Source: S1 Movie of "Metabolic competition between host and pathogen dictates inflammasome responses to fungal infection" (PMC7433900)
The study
The authors infect macrophages with the laboratory reference strain SC5314 and 20 other clinical isolates of the yeast C. albicans, which differ in how well they form hyphae (long filaments), and use live cell imaging to follow macrophage death and inflammasome activation.

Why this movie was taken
It shows one isolate, P94015, which stays in the yeast form and does not make hyphae. Primary mouse bone marrow-derived macrophages were infected at 6 Candida per macrophage; in the general protocol they were co-incubated for 1 h and washed three times before imaging. Single panel: bright field (gray) merged with DRAQ7 (far-red channel, shown red), a dye that stains dead cells, marking the nuclei of macrophages whose plasma membrane has lost integrity. Widefield (epifluorescence) microscope; 145 frames, one every 15 min for 36 h, played at 14 frames per second; printed clock in h:min. No scale bar is given.

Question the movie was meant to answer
What happens to the macrophages and to the yeast cells over 36 h when the infecting isolate does not form hyphae, and when does any change occur?

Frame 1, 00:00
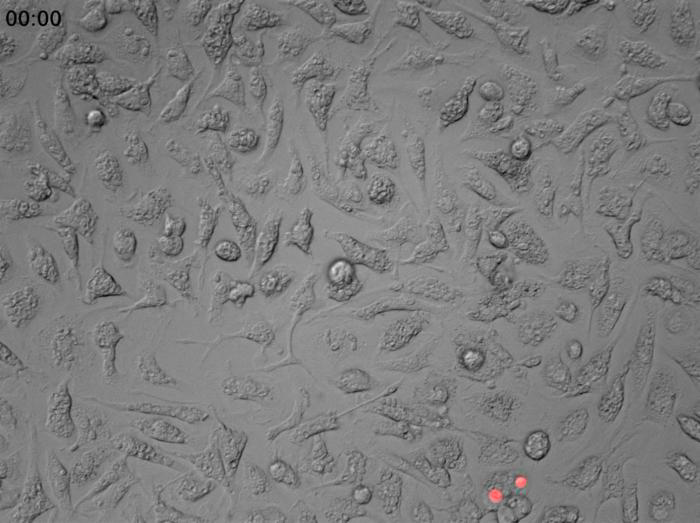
Bone marrow-derived macrophages are professional phagocytes: they recognise Candida wall glucans and mannans through receptors such as Dectin-1, engulf the yeast into phagosomes, and try to acidify and kill it. From other work, C. albicans commonly fights back by forming hyphae, which stretch and pierce the phagosome, activate the NLRP3 inflammasome and trigger gasdermin D-driven pyroptosis; later, fungal growth can also kill macrophages by using up their glucose. P94015 stays as yeast, so this movie asks how much macrophage death remains without filaments, and when it comes.

At the start the macrophages are alive and adherent. Most are well spread or spindle-shaped, several extend long, thin processes over the substrate, and their membranes exclude DRAQ7. Only two nuclei, close together in one small cluster, have taken up the dye, so baseline death is very low; those cells may have been damaged before imaging began. A few cells are rounded and refractile but DRAQ7-negative, so rounding here does not mean membrane rupture. The cytoplasm is full of rounded granules. Some are probably ingested yeast, as expected after the hour of co-incubation and washing, but bright field alone cannot separate them reliably from vacuoles. No hyphae are visible, and few yeast are evident between cells.

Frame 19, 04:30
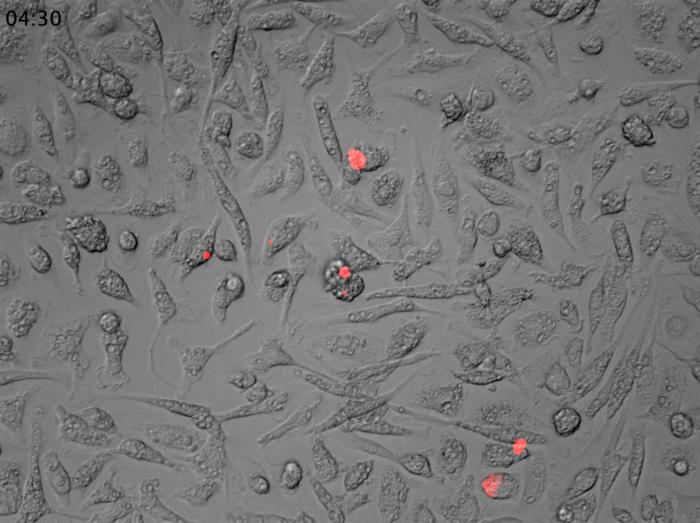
Macrophage death stays rare through 4.5 h. Six or seven nuclei carry DRAQ7, up from two, and most of the new ones appear around 3 h, while nearly all other macrophages still exclude the dye, move and extend processes. No hyphae are visible, so the early wave of lysis that filamenting Candida can cause is missing here. One macrophage-sized refractile body, rounded from the start, gains dye only from about 3 h, so rounding came well before membrane rupture there.

Live macrophages appear to be eating the dead ones (efferocytosis). A rounded, pale cell stains at 02:45 and by 03:00 its dye lies within an elongated macrophage beside it, shrinking to a speck by 04:30; a second small spot shrinks more slowly. One of the two original nuclei moves onto a rounded, granular macrophage by 02:30 and turns patchy, as digestion would produce. The other drifts out of the field by 01:30, so its loss says nothing about clearance.

Many macrophages hold distinct rounded bodies and a few look packed like grapes, perhaps with yeast budding inside phagosomes, but bright field cannot yet confirm growth.

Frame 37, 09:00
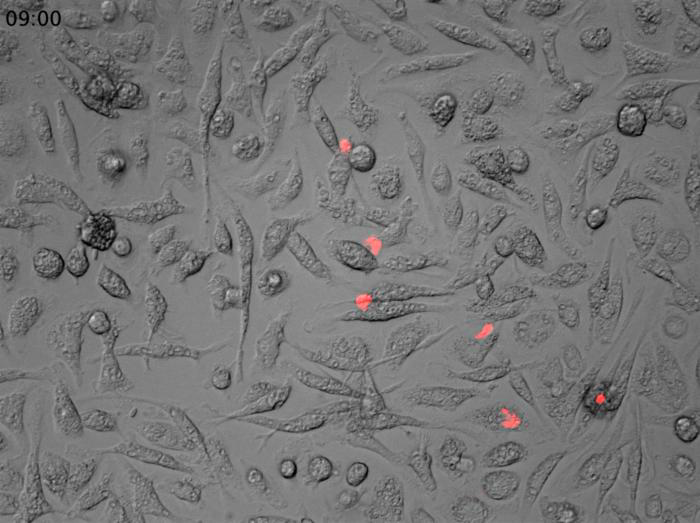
Macrophage death and clearance stay roughly in balance through 9 h, with about six DRAQ7 sites at the end but not all the same ones as before. One nucleus stains by 05:30 in a small refractile body. Between 05:00 and 05:45 two adjoining dead, rounded macrophages lose their bodies and leave their nuclei against live spindle-shaped neighbours. Another nucleus stains at 08:45 in a dark macrophage that had been rounded since before 04:30, again showing that rounding can precede rupture by hours. Almost all other macrophages exclude the dye, crawl and stay spread.

Older signals disappear: small spots inside macrophages by 04:45 and about 06:15, and a larger one that breaks up at the edge of a macrophage and is gone by 07:30–08:00. Another breaks into pieces over a spread macrophage. This strengthens the case for efferocytosis and DNA digestion, though bright field cannot prove the debris is inside.

No hyphae are visible. Many macrophages remain full of round bodies. A short chain of oval yeast lies between macrophages at 07:15 and is gone by 07:30, so at least some budding yeast are already loose and carried by the medium, but no lasting extracellular growth follows yet.

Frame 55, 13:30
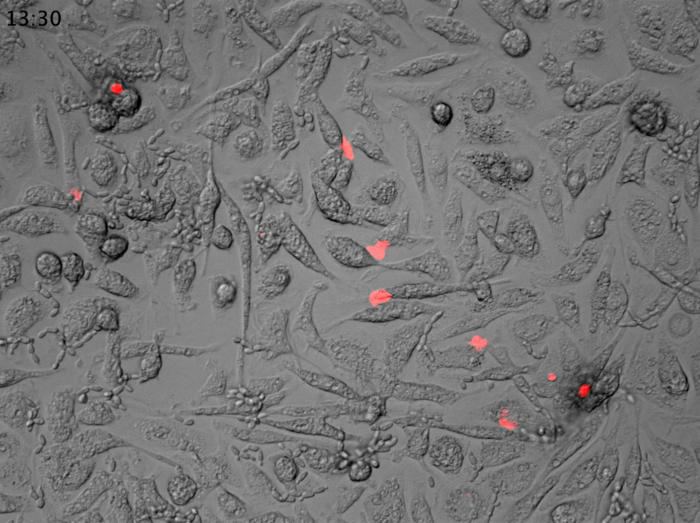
Yeast growth is now outrunning containment, although most macrophages are still alive. The rounded macrophage that stained at 08:45 loses its outline by 10:00 and leaves a mass of yeast and short chains around its nucleus. Two other dark, densely granular macrophages break down the same way, one losing its outline by 11:15–11:30 and staining by 11:45, the other staining at 12:30. Yeast-packed macrophages thus rupture and release their load; the bursting could come from crowding or a death programme, which DRAQ7 cannot tell apart.

Lysis does not explain every clump. Dozens of yeast appear among unstained central macrophages between 09:45 and 10:00, too fast for budding, and other clumps come and go within one or two intervals, so floating yeast probably settle from elsewhere. Non-lytic expulsion is possible, but a study that filmed it found it in under 1% of cases, in a macrophage line and not in primary cells (PMC3430864). By 10:45 most of the central clump has dispersed and one macrophage is large, round and stuffed, probably after taking some up.

By 13:30 clumps and short chains of oval to elongated cells lie across much of the field. The chains look like mother and daughter cells that stay attached; no clear hyphae are seen. DRAQ7 sites rise only from six to about nine, while two small ones fade, so fungal expansion precedes widespread death.

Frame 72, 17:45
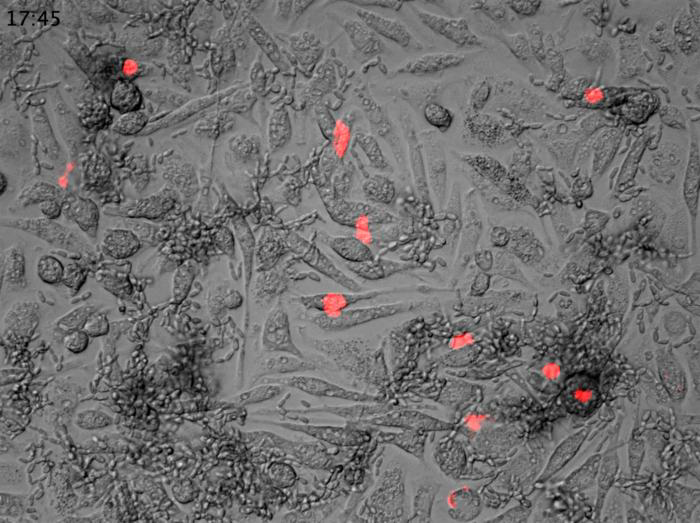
The yeast are now in rapid, largely extracellular growth, while macrophage death still lags. Clumps that were scattered at 13:30 expand and merge into mats and heaps, thick enough by 17:45 to blur out of focus. The cells stay oval to elongated and attached in branching chains pinched at each junction, so budding without full separation explains the spread and no clear hyphae are seen. One clump of tens of cells appears between 13:45 and 14:00, too fast for budding alone; it probably drifted in or was released, yet no new nucleus stains beside it.

DRAQ7 sites rise only from about nine to eleven or twelve. The dark, granular macrophage that was rounded at 13:30 blurs from 14:15, yeast stand out in its place by 15:00–15:15, and a nucleus stains among them at 15:45. Escape there seems to come shortly before dye entry, though the yeast could have hidden an earlier, faint signal. Faint dye fragments over another macrophage become a crescent curved around it at 17:00, as for engulfed debris, but all stained nuclei brighten together in that frame, probably through focus, so this is not clearly a new death.

The larger older signals persist. Many spindle-shaped macrophages still exclude dye and change shape, but the fungal mass is probably draining their glucose.

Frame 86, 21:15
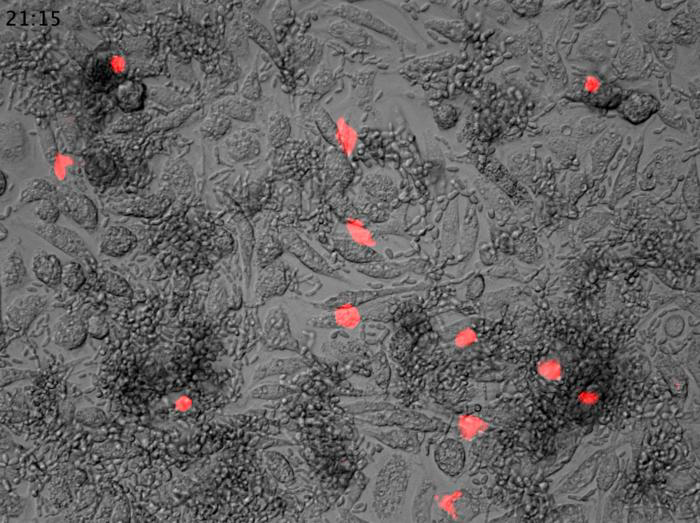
The yeast keep expanding and burying the macrophages, yet most macrophage membranes still hold. Mats thicken and join over much of the field through budding of oval, attached cells, with no clear hyphae. Some spread is relocation: dense clumps appear among spindle-shaped macrophages and beside a rounded one between 18:15 and 19:00, too fast for budding alone and with no newly stained nucleus there. They probably drifted or were carried.

DRAQ7 sites rise only from eleven to about twelve. The clearest new death is a nucleus inside a thick mat by 20:45. A small paired signal becomes a larger wedge by 20:00, perhaps a neighbouring cell dying, while two small signals appear around 19:00–19:30 and fade or nearly disappear. Most large stained nuclei persist.

Physical contact with abundant yeast is therefore not enough to lyse macrophages quickly. If glucose loss is to kill them, it has probably not yet reached a lethal level, although the mats may hide some dead or rounded cells.

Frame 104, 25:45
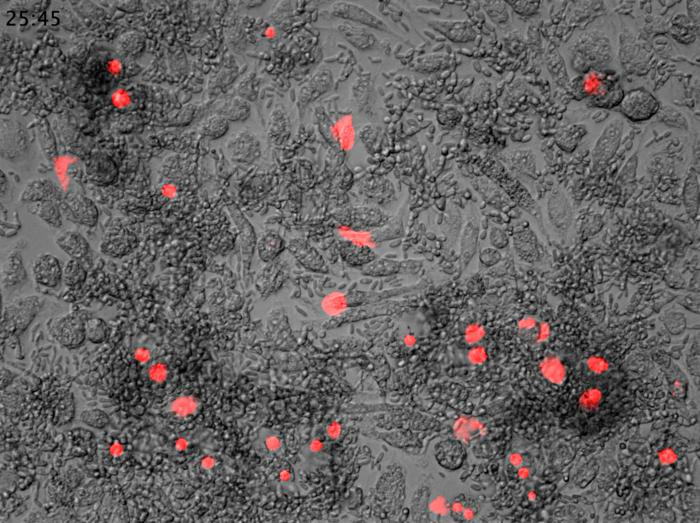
Widespread macrophage death has now begun, more than ten hours after the yeast first broke out. DRAQ7 sites stay at 12–13 until 22:45, reach about 15 by 23:30, 20 by 24:15, 25 by 25:00 and nearly 35 by 25:45. Some close pairs may be fragments of one nucleus, but the acceleration is clear.

Most new nuclei are small and compact, and lie in or beside dense yeast mats, often near earlier deaths. Several then enlarge or brighten as dye enters. Smooth pale bulges beside two of them are probably ballooned membrane, suggesting lytic death.

Spindle-shaped macrophages in thinner growth mostly still exclude dye. Glucose exhaustion fits the delay, but it should spread through the medium, so the clustering suggests local depletion, heavy yeast burden or contact also matters. DRAQ7 cannot distinguish these, or pyroptosis from other lysis.

The yeast still bud without clear hyphae. One older nucleus turns patchy, but clearance no longer keeps pace.

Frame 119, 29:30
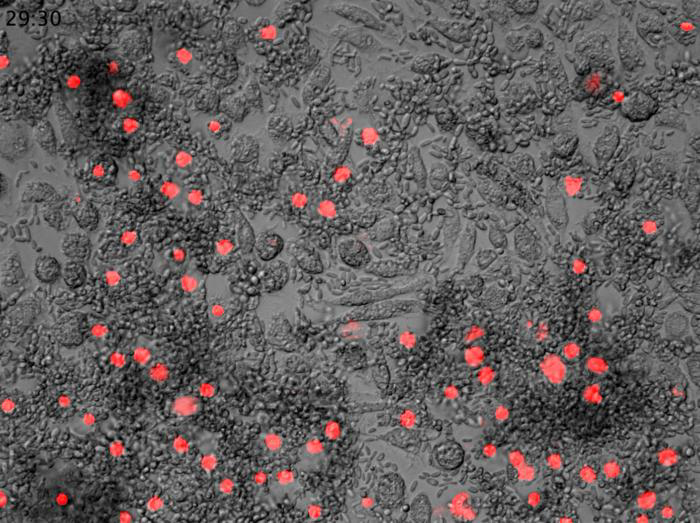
Macrophage death is now a sustained wave: DRAQ7 sites rise from nearly 35 to about 50 by 27:00, about 70 by 28:15 and just over 80 by 29:30. New nuclei appear within the mats, at their edges and among more thinly covered macrophages, and over the interval they lie hardly closer to earlier deaths than chance would place them. The hazard is thus becoming general rather than passing from cell to cell. Many begin as compact spots and brighten or enlarge, and a pale, smooth outline around one nucleus by 27:30 again suggests lytic ballooning.

Several large, long-stained nuclei beside live macrophages also thin and nearly vanish. One starts by about 26:30, but four others, far apart, fall below about 60% of their signal together near 28:00 and are mostly gone by 29:00, while most nuclei in thick mats persist. Digestion by surviving neighbours is possible, but this near-synchrony fits a shared cause at least as well, such as nuclease released by the dying cells, a change in the medium, or partly focus.

A dense heap of yeast appears at the field's edge between 28:00 and 28:15, too fast for budding, so it probably drifted in. The mats elsewhere gain little extra area, perhaps because nutrients are short or because little bare space remains. This fits glucose starvation spreading to more macrophages but does not prove it; many spindle-shaped cells still exclude dye. No clear hyphae accompany the wave.

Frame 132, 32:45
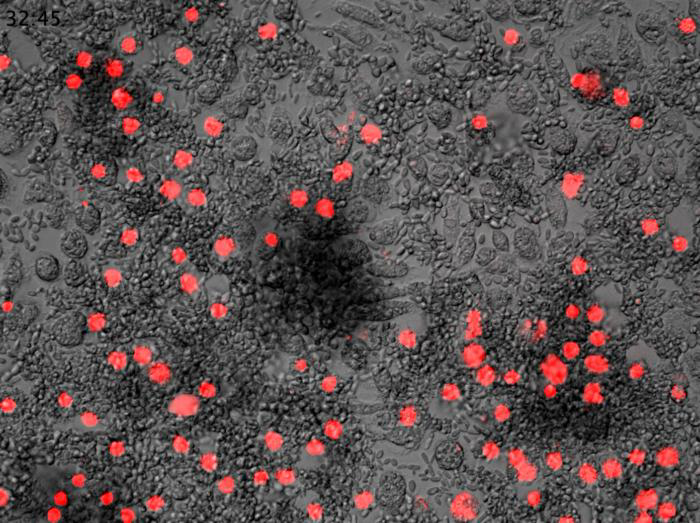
Macrophage death continues but slows: DRAQ7 sites rise from just over 80 to the mid-90s by 30:30, then creep only to about 100 by 32:45, less than half of the previous interval's gain. The most vulnerable cells in the mats may mostly have died, though overlap and thick yeast could hide later deaths. New nuclei now stain as often in thinner growth as in dense growth. Beside one, stained by 31:45, a smooth pale bulge again suggests lytic ballooning, and a dark rounded macrophage elsewhere loses its outline as a nucleus stains in its place.

Beneath the heap at the field's edge, stained nuclei rise to four by 31:45. A second dense heap covers central macrophages between 32:30 and 32:45, within one 15-min interval and far too fast for budding, so it probably drifted in. At its edge, a rounded macrophage that held a faint spot for hours has a bright nucleus already at 32:30, before the heap arrives, so the heap did not start that death.

Faint debris beside spindle-shaped macrophages persists with little further loss, so clearance is limited. Many macrophages still exclude dye, so if glucose loss is killing them, they differ in tolerance or local exposure. No clear hyphae appear.

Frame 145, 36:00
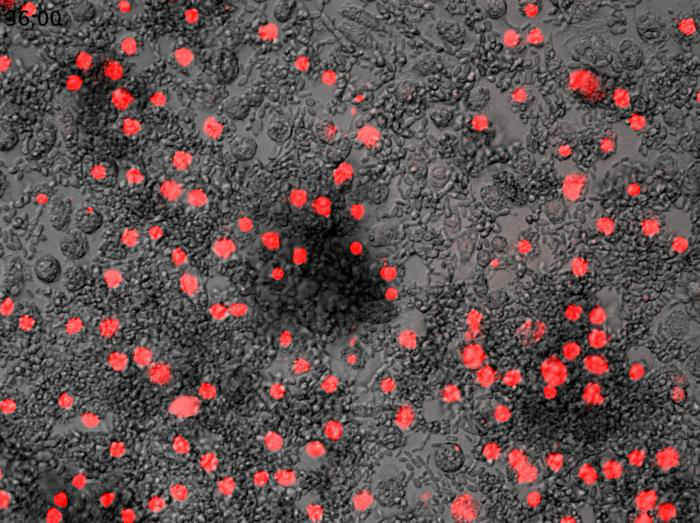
Macrophage death picks up again by 36 h and now reaches cells that had been spared. DRAQ7 sites rise from roughly 100 to about 130, a larger gain than in the previous interval, so the slow spell was a pause rather than the end of the wave.

New nuclei stain one after another around and beneath the central heap from 33:15 to 36:00, including two at its edge near elongated macrophages by 35:15. Local nutrient depletion or yeast burden beneath the heap could contribute, but most new deaths lie elsewhere, now including areas that had been thinly covered, where several macrophages lose their outlines. That breadth fits medium-wide glucose exhaustion, though glucose was not measured. A smooth bulge beside one new nucleus again suggests lytic ballooning. In the last half hour a faint, diffuse DRAQ7 haze grows around one recent death in thin growth, perhaps DNA leaking from broken cells, though stray fluorescence is possible.

Some rounded and spindle-shaped macrophages still exclude dye, so killing is incomplete. The yeast remain oval, budding and without clear hyphae: P94015 escapes and overgrows from about 10 h, yet mass macrophage lysis begins only near 23–24 h. Clear filaments did not precede this late death; its mechanism remains unresolved here.

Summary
Macrophages engulf Candida and try to hold it in phagosomes. The yeast survive by budding, while macrophages depend on an intact membrane and, from other work, on glucose. For about the first 9 h the macrophages stay spread and motile and mostly exclude DRAQ7 (two sites at 00:00, about six at 09:00), while some dead cells end up inside or against live neighbours and fade, suggesting that they are cleared.

From 08:45 to 15:45 four dark, yeast-packed, rounded macrophages break down, and by 10:00 budding yeast also appear between intact macrophages. They build clumps by 13:30 and thick mats by 21:15, as oval, attached cells without clear hyphae. Even then only about twelve sites carry DRAQ7.

Death accelerates from about 23–24 h. DRAQ7 sites reach nearly 35 by 25:45, just over 80 by 29:30, pause near 100 until 32:45, and reach about 130 by 36:00, first mainly in the mats and later more widely. Pale bulges beside some nuclei suggest lytic death. Some macrophages still exclude the dye at the end.

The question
Without clear hyphae, P94015 still overgrows the culture and many macrophages lose membrane integrity, but late. Macrophages largely survive the first 9 h, yeast break out around 10 h, and mass death starts near 23–24 h and continues to 36 h.

The movie answers what happens and when clearly: compare 00:00, 09:00, 21:15, 29:30 and 36:00. It only partly shows why. The long delay after overgrowth fits glucose exhaustion, but there is no glucose measurement, inflammasome reporter, uninfected control or filamenting strain here. Counts are approximate, because stained nuclei can disappear, leave the field or lie hidden under thick mats.

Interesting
1. Yeast escape in more than one way. Four yeast-packed macrophages rupture between 08:45 and 15:45, yet most clumps appear without a newly stained nucleus beside them. Some arrive within 15 min, so drifting yeast released elsewhere or never eaten are likely sources. Non-lytic expulsion is possible, but it was seen in under 1% of cases in a macrophage line, and not in primary cells, with hypha-forming Candida (PMC3430864). I am confident of the ruptures and of the mismatch, not of its cause. Fluorescent yeast, a stain for extracellular yeast and faster confocal imaging could separate these.

2. Early mass death clusters in or beside mats, although the medium is shared: about four fifths of the new nuclei up to 25:45 lie in the denser half of the field, but this bias is gone by 32:45. Local nutrient depletion, heavy yeast burden or contact could sensitise macrophages. I am fairly sure of the early bias. Glucose add-back, medium mixing, yeast separated by a permeable insert, and NLRP3- or gasdermin D-deficient macrophages would test this.

3. Several long-stained nuclei beside live macrophages fade between about 26:30 and 29:00, during mass death, so instantaneous DRAQ7 counts underestimate cumulative death. Four widely separated ones fade almost in step, so a shared cause such as released nuclease or a change in the medium is at least as likely as digestion by neighbours. I am sure of the loss and moderately sure that it is not only focus. Labelled macrophages, efferocytosis or nuclease inhibitors and tracking of each nucleus would test it.

